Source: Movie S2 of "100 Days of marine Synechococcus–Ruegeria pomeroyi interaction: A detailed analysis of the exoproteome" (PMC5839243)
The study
The authors grow the marine heterotrophic bacterium Ruegeria pomeroyi DSS-3, which has a flagellum, together with the cyanobacterium Synechococcus sp. WH7803 for 100 days and follow the proteins released into the medium. Separately, they image R. pomeroyi alone in media with different organic carbon sources and concentrations.

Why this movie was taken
It shows the condition with no added carbon source. Cells were grown in marine broth for 40 h, washed, starved for 4 days in seawater, then placed in artificial seawater (ASW) with ammonium and vitamins; in the described assay, incubation before imaging was 4 h. Single panel, greyscale transmitted light, no fluorescent marker, concave microscope slide, 100× objective, widefield sCMOS camera. The methods describe 10 s videos of fields with about 60 cells; the frame interval and scale are not given, and no clock or scale bar is seen in the frames checked. The large dark object at the right edge is not identified in the paper.

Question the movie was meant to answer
What kind of movement, if any, do the cells show in this medium?

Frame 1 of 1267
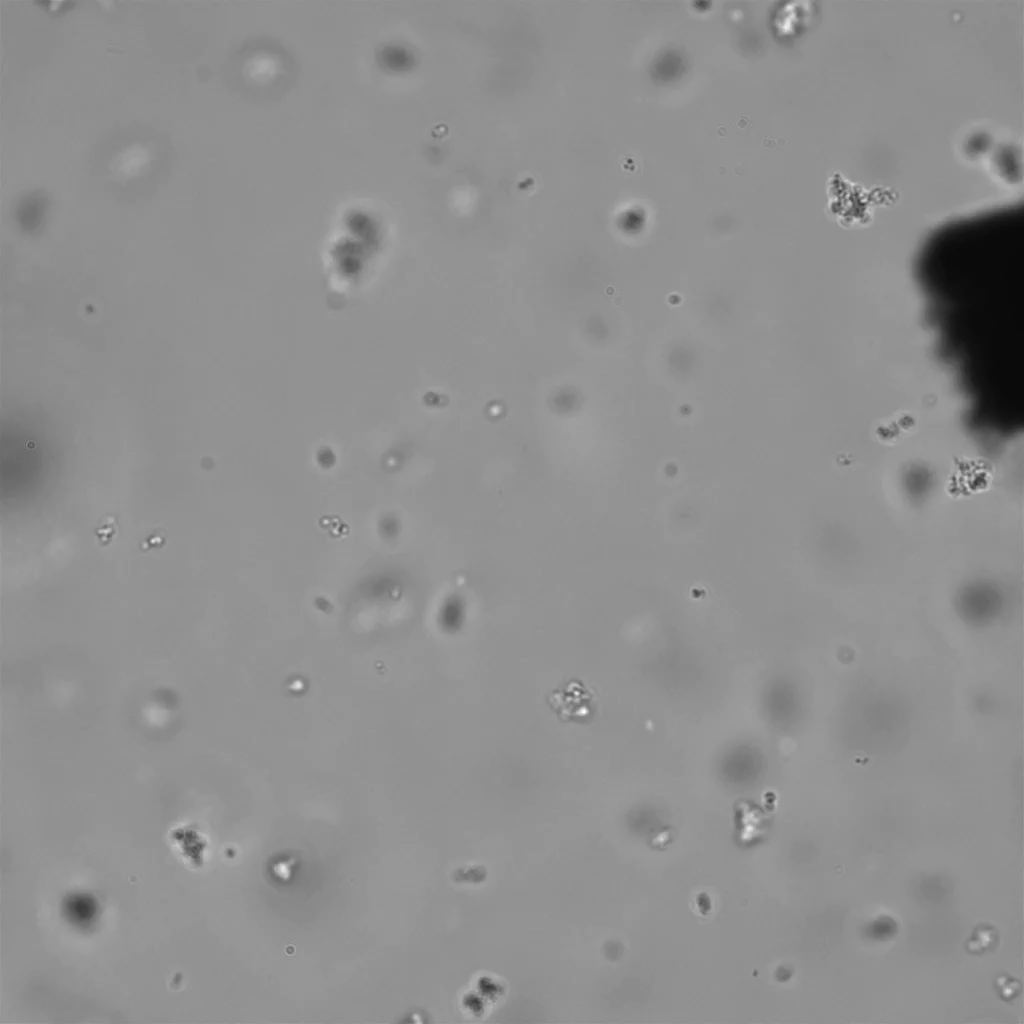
Starved Ruegeria pomeroyi cells are suspended in a drop of seawater medium that supplies ammonium and vitamins but no added carbon. This marine heterotroph draws energy from organic compounds, so each cell here must live on internal reserves or traces of carbon in the water. It carries a flagellum, a helical filament turned by a membrane motor that runs on an ion gradient, which respiration normally maintains. Swimming can carry a cell toward food, but building and turning a flagellum uses scarce resources; some other marine bacteria slow down when starved, while others keep swimming. The movie tests which applies here: propelled cells should follow sustained, independent paths, whereas passive ones should only jitter by Brownian motion or drift together with the fluid.

At this moment the population is a mixture of small single bodies, probably individual cells, pairs and short groups, and grape-like clumps that are probably many cells stuck together. In related roseobacters, clustering often accompanies a sessile state, but clumps could equally have formed during washing and starvation. Particles are dark or bright partly according to focal depth, so contrast does not report viability; their blurring at many depths shows that much of the material is suspended. One still frame cannot show whether any flagellum is working.

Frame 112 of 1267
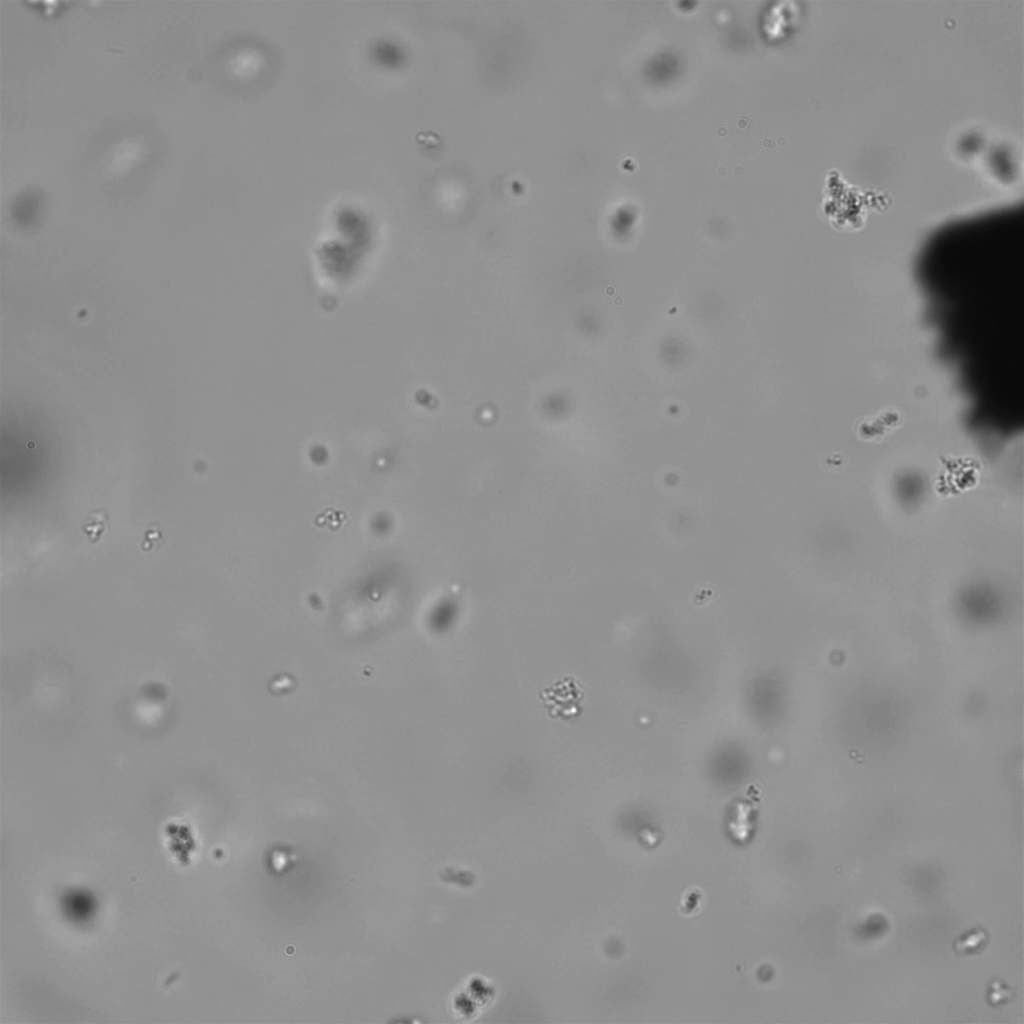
Over this interval the starved cells are being carried by the fluid rather than swimming. Most singles, small groups and grape-like clumps shift slowly the same way, away from the large dark object, by no more than roughly their own width. That neighbours of very different size move together points to a shared current, whereas flagella would send cells along independent paths. Displacements differ somewhat between particles, and a broad, strongly defocused shadow, probably material on the glass, stays put; both argue against simple stage drift. The dark object and the small fixed rings say nothing about this, because they sit at the same places in the companion peptone movie and so probably lie in the light path.

On top of this, small groups wobble, turn and change focus. One three-lobed group creeps slightly against the general drift, but by less than its own width, so thermal collisions or local differences in flow probably suffice. Clumps keep their overall grouping as they tilt, suggesting that their cells are stuck together. No sustained run is seen; whether flagella are absent or merely idle cannot be told.

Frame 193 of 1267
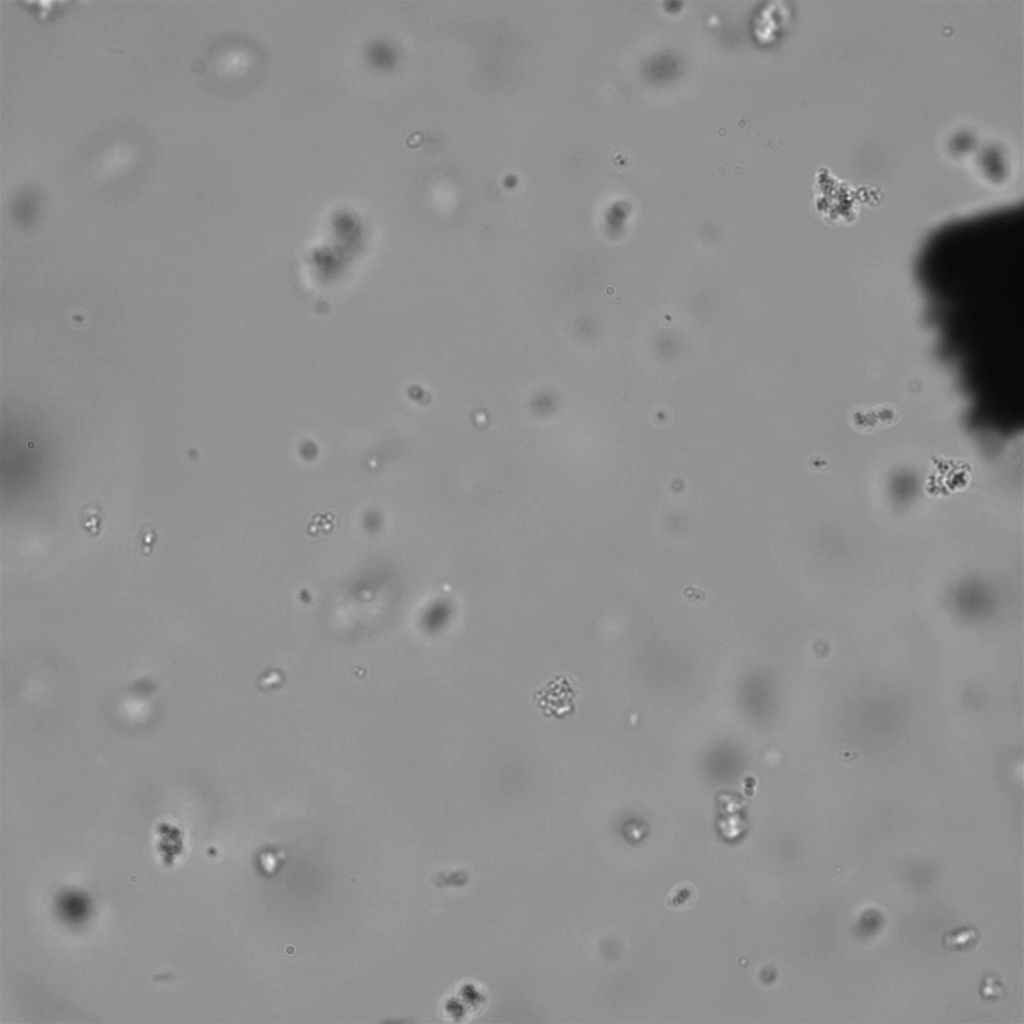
The starved cells still behave as passive passengers of a slow current. Large clumps, small groups and blurred material deeper in the drop mostly shift the same way, away from the dark object.

Small bodies scatter more around this shared drift than big clumps do: some move further than their neighbours, and at least two small ones edge the opposite way, by only about a body width. That size dependence fits Brownian motion, since thermal collisions displace a small particle more than a heavy clump, although flow differing with depth could add to it. Small groups also turn, and the elongated one near the dark object swings level while staying together, so its cells are probably attached.

If these frames span the described 10 s, this interval is about 0.6 s, long enough for typical swimming bacteria to cover several body lengths. No cell here does, though brief or rare runs remain possible.

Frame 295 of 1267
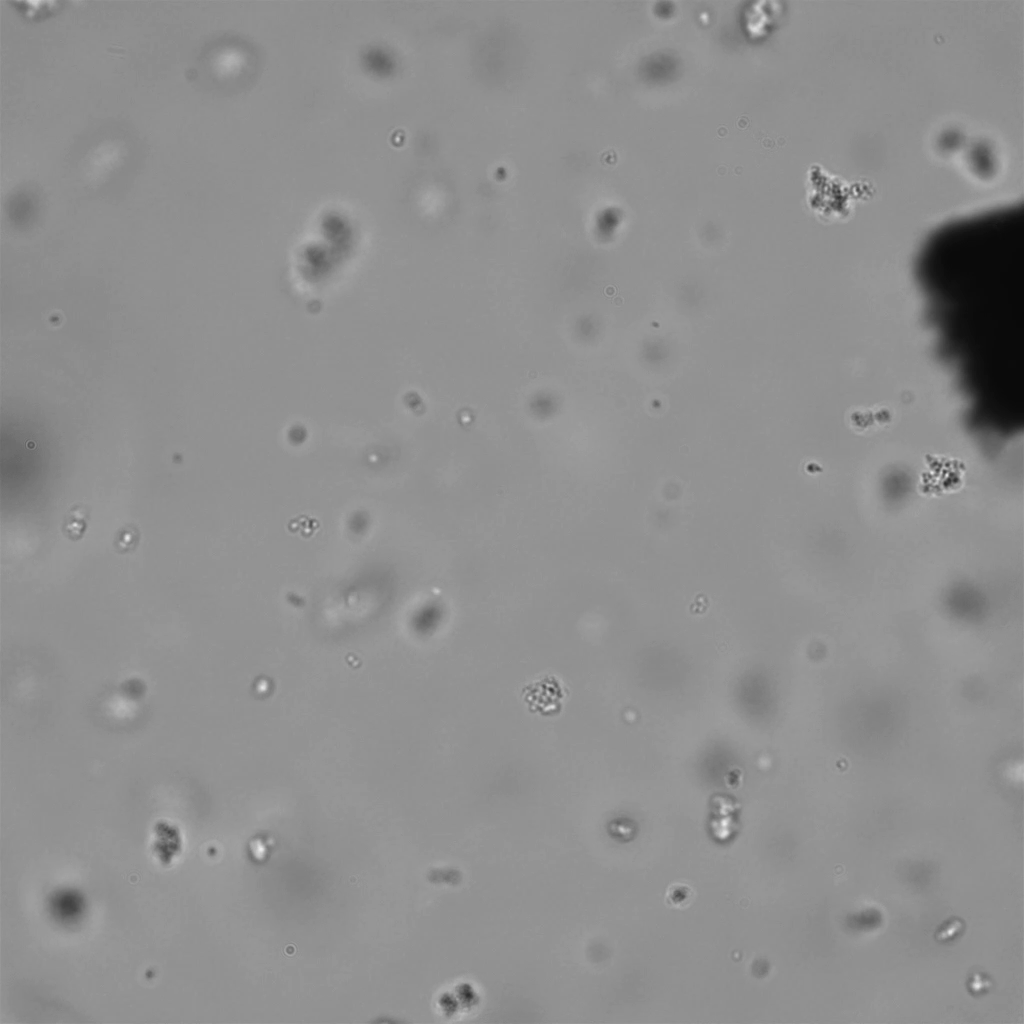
The starved cells still show no recognisable swimming. The most informative is a tiny body near the middle of the field, possibly a single rod-shaped cell: it turns from level to nearly upright and back, yet shifts only slightly, mostly along with the current. A working flagellum should move such a cell along its axis between turns; repeated reorientation without a run fits rotational Brownian motion, although weak, brief propulsion cannot be excluded.

Several small groups far from the dark object travel about twice as far as most big clumps, but roughly in parallel, so faster flow at their position or depth is likelier than swimming. This means part of the size-dependent scatter I attributed to thermal motion probably comes from uneven flow.

The four-lobed group tumbles into a flatter outline without separating, supporting attachment between its cells. One three-lobed group creeps steadily across and slightly against the drift, by about half its width; local flow could explain this, but it deserves watching.

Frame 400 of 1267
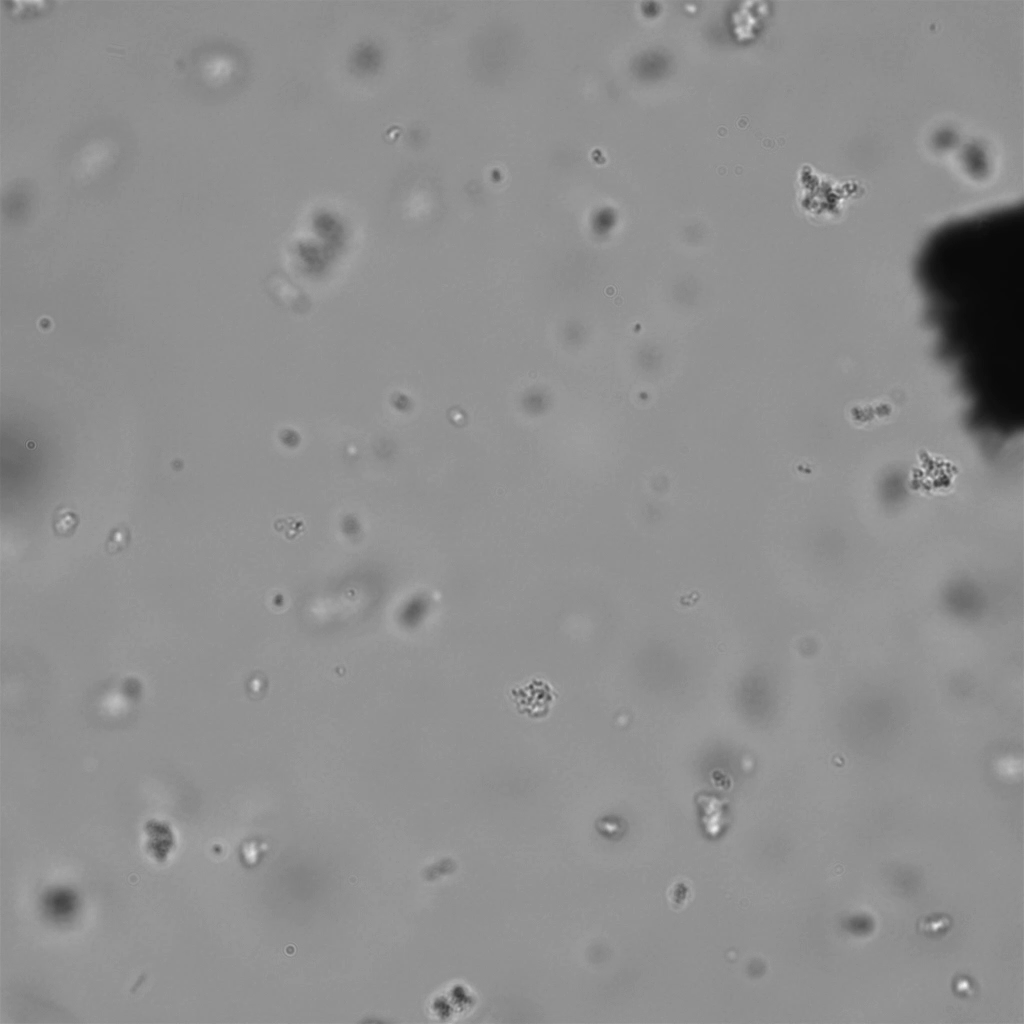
The starved cells remain passive: the current still carries most of the population away from the dark object, and small bodies mainly tumble on top of that drift. If the movie lasts 10 s, this interval is about 0.8 s, yet most bodies move only around their own width or less. The fastest clear mover, a tiny dark body near the middle, goes about two body lengths along with the flow, so faster local flow explains it without propulsion.

Near the lower edge, one body turns from a compact spot into a thin rod, probably a single cell rolling from end-on to side-on. Another small body does the reverse. Neither breaks into a run along its axis, which fits rotational Brownian motion. A tiny body over a blurred clump swivels almost in place while the clump drifts; it may be held at a surface, but its turning is too irregular here to suggest a driven motor.

The elongated group beside the dark object barely follows the current while a neighbouring clump does, supporting uneven flow.

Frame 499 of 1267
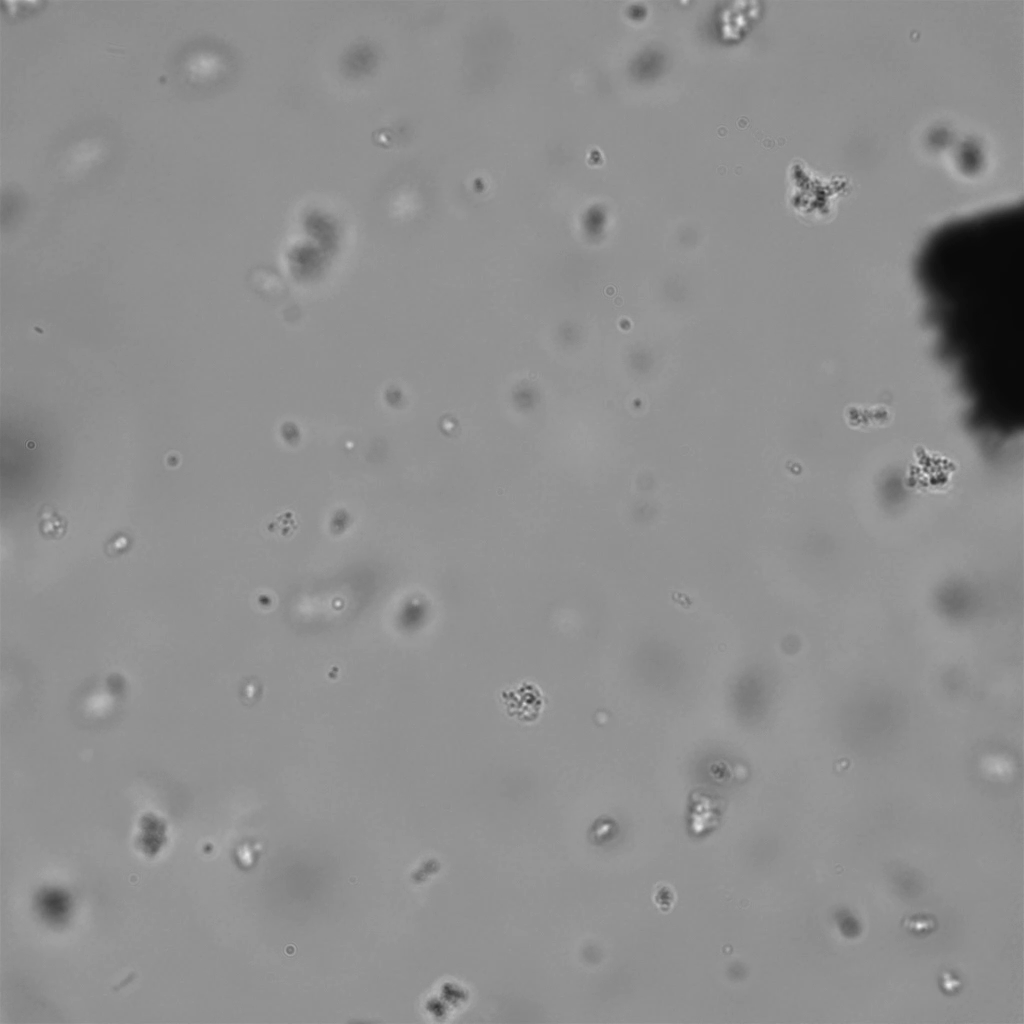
The starved cells still drift passively and show no sustained run. Clumps and small groups again move away from the dark object, mostly by about a body width or less. The large clump and the elongated group nearest its lower edge hardly advance, so the water at their depth probably moves more slowly just now. The dark object itself is an unlikely cause: in the companion peptone movie it sits at the same place and drifting clumps vanish and reappear at its edge as if passing behind a mask, so it is probably in the light path rather than a wall in the drop.

Rotation continues without propulsion: near the far edge, a compact spot becomes a short rod, and below the middle a faint ring gradually resolves into a three-lobed group while advancing only slightly. A cell or group tilting and changing depth would explain both. Another small body edges against the drift by less than its own width, within what thermal collisions could produce.

A tiny body over a pale blurred clump now shifts and brightens as it changes focus; if this is the one I thought might be surface-held, that idea is weakened. Idle and absent flagella would look alike here.

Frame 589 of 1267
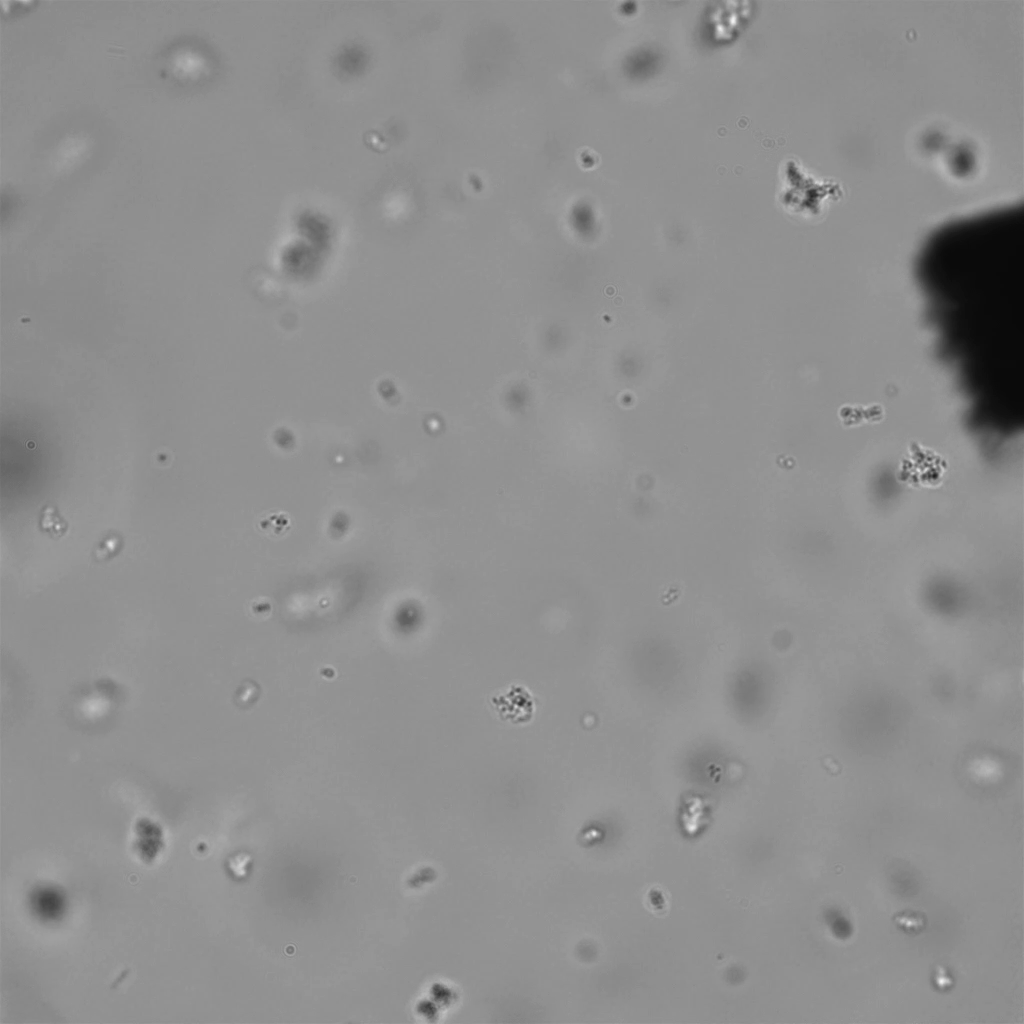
The starved cells are still carried rather than swimming. The large clump and elongated group near the lower edge of the dark object now advance about as far as clumps elsewhere, so their earlier lag was temporary, probably a passing local difference in flow.

The best candidate for propulsion is a tiny rod near the far edge, which shifts by somewhat more than its own length, roughly along its initial axis, while turning level. Part of that is drift, and rods diffuse more easily lengthwise, so thermal motion probably explains the rest. A compact body in mid-field outpaces its neighbours, but steadily and nearly with the current, without a burst.

Small groups keep tumbling: the four-lobed one flattens and the three-lobed one becomes more compact, yet both hold together. If the movie lasts 10 s, this interval spans about 0.7 s, so rare runs elsewhere in the movie remain possible.

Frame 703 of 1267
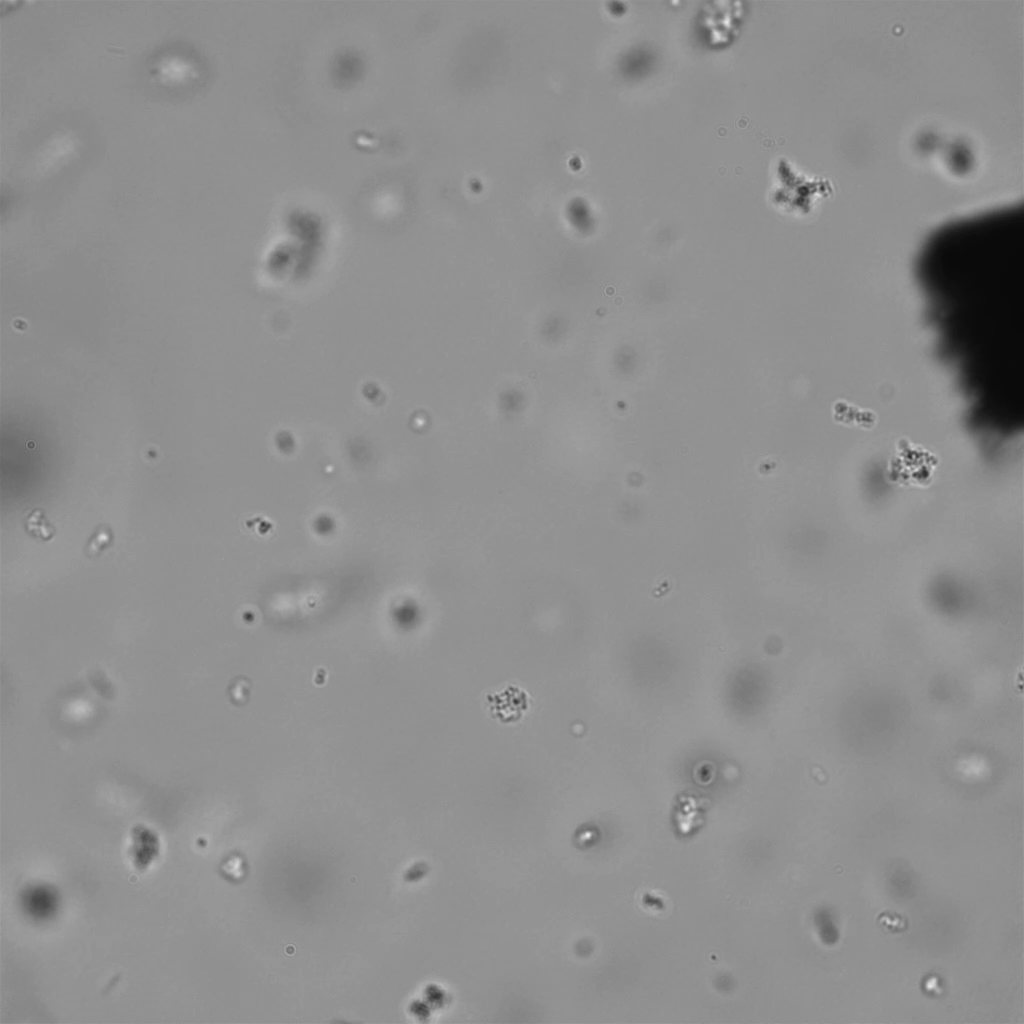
The starved cells keep drifting with the current, and the changes beyond that are turns rather than runs. A two-lobed body left of mid-field, probably a pair or a dividing cell, goes from lying level through a compact, end-on outline to standing upright, shifting by less than its own length. Nearby, a short rod tips the other way into a compact spot. If the movie lasts 10 s, this took about 0.9 s, and such slow, uncoordinated tumbling fits thermal rotation with some shear from the flow.

The tiny body over the pale blurred clump swivels briefly upright while travelling about as far as the clump, so my idea that a surface held it is now unlikely. A compact pair below the elongated group moves furthest, but with the current. One small spot beside a drifting dark clump barely moves along the flow, perhaps because it lies in slower water or because Brownian motion offset the drift.

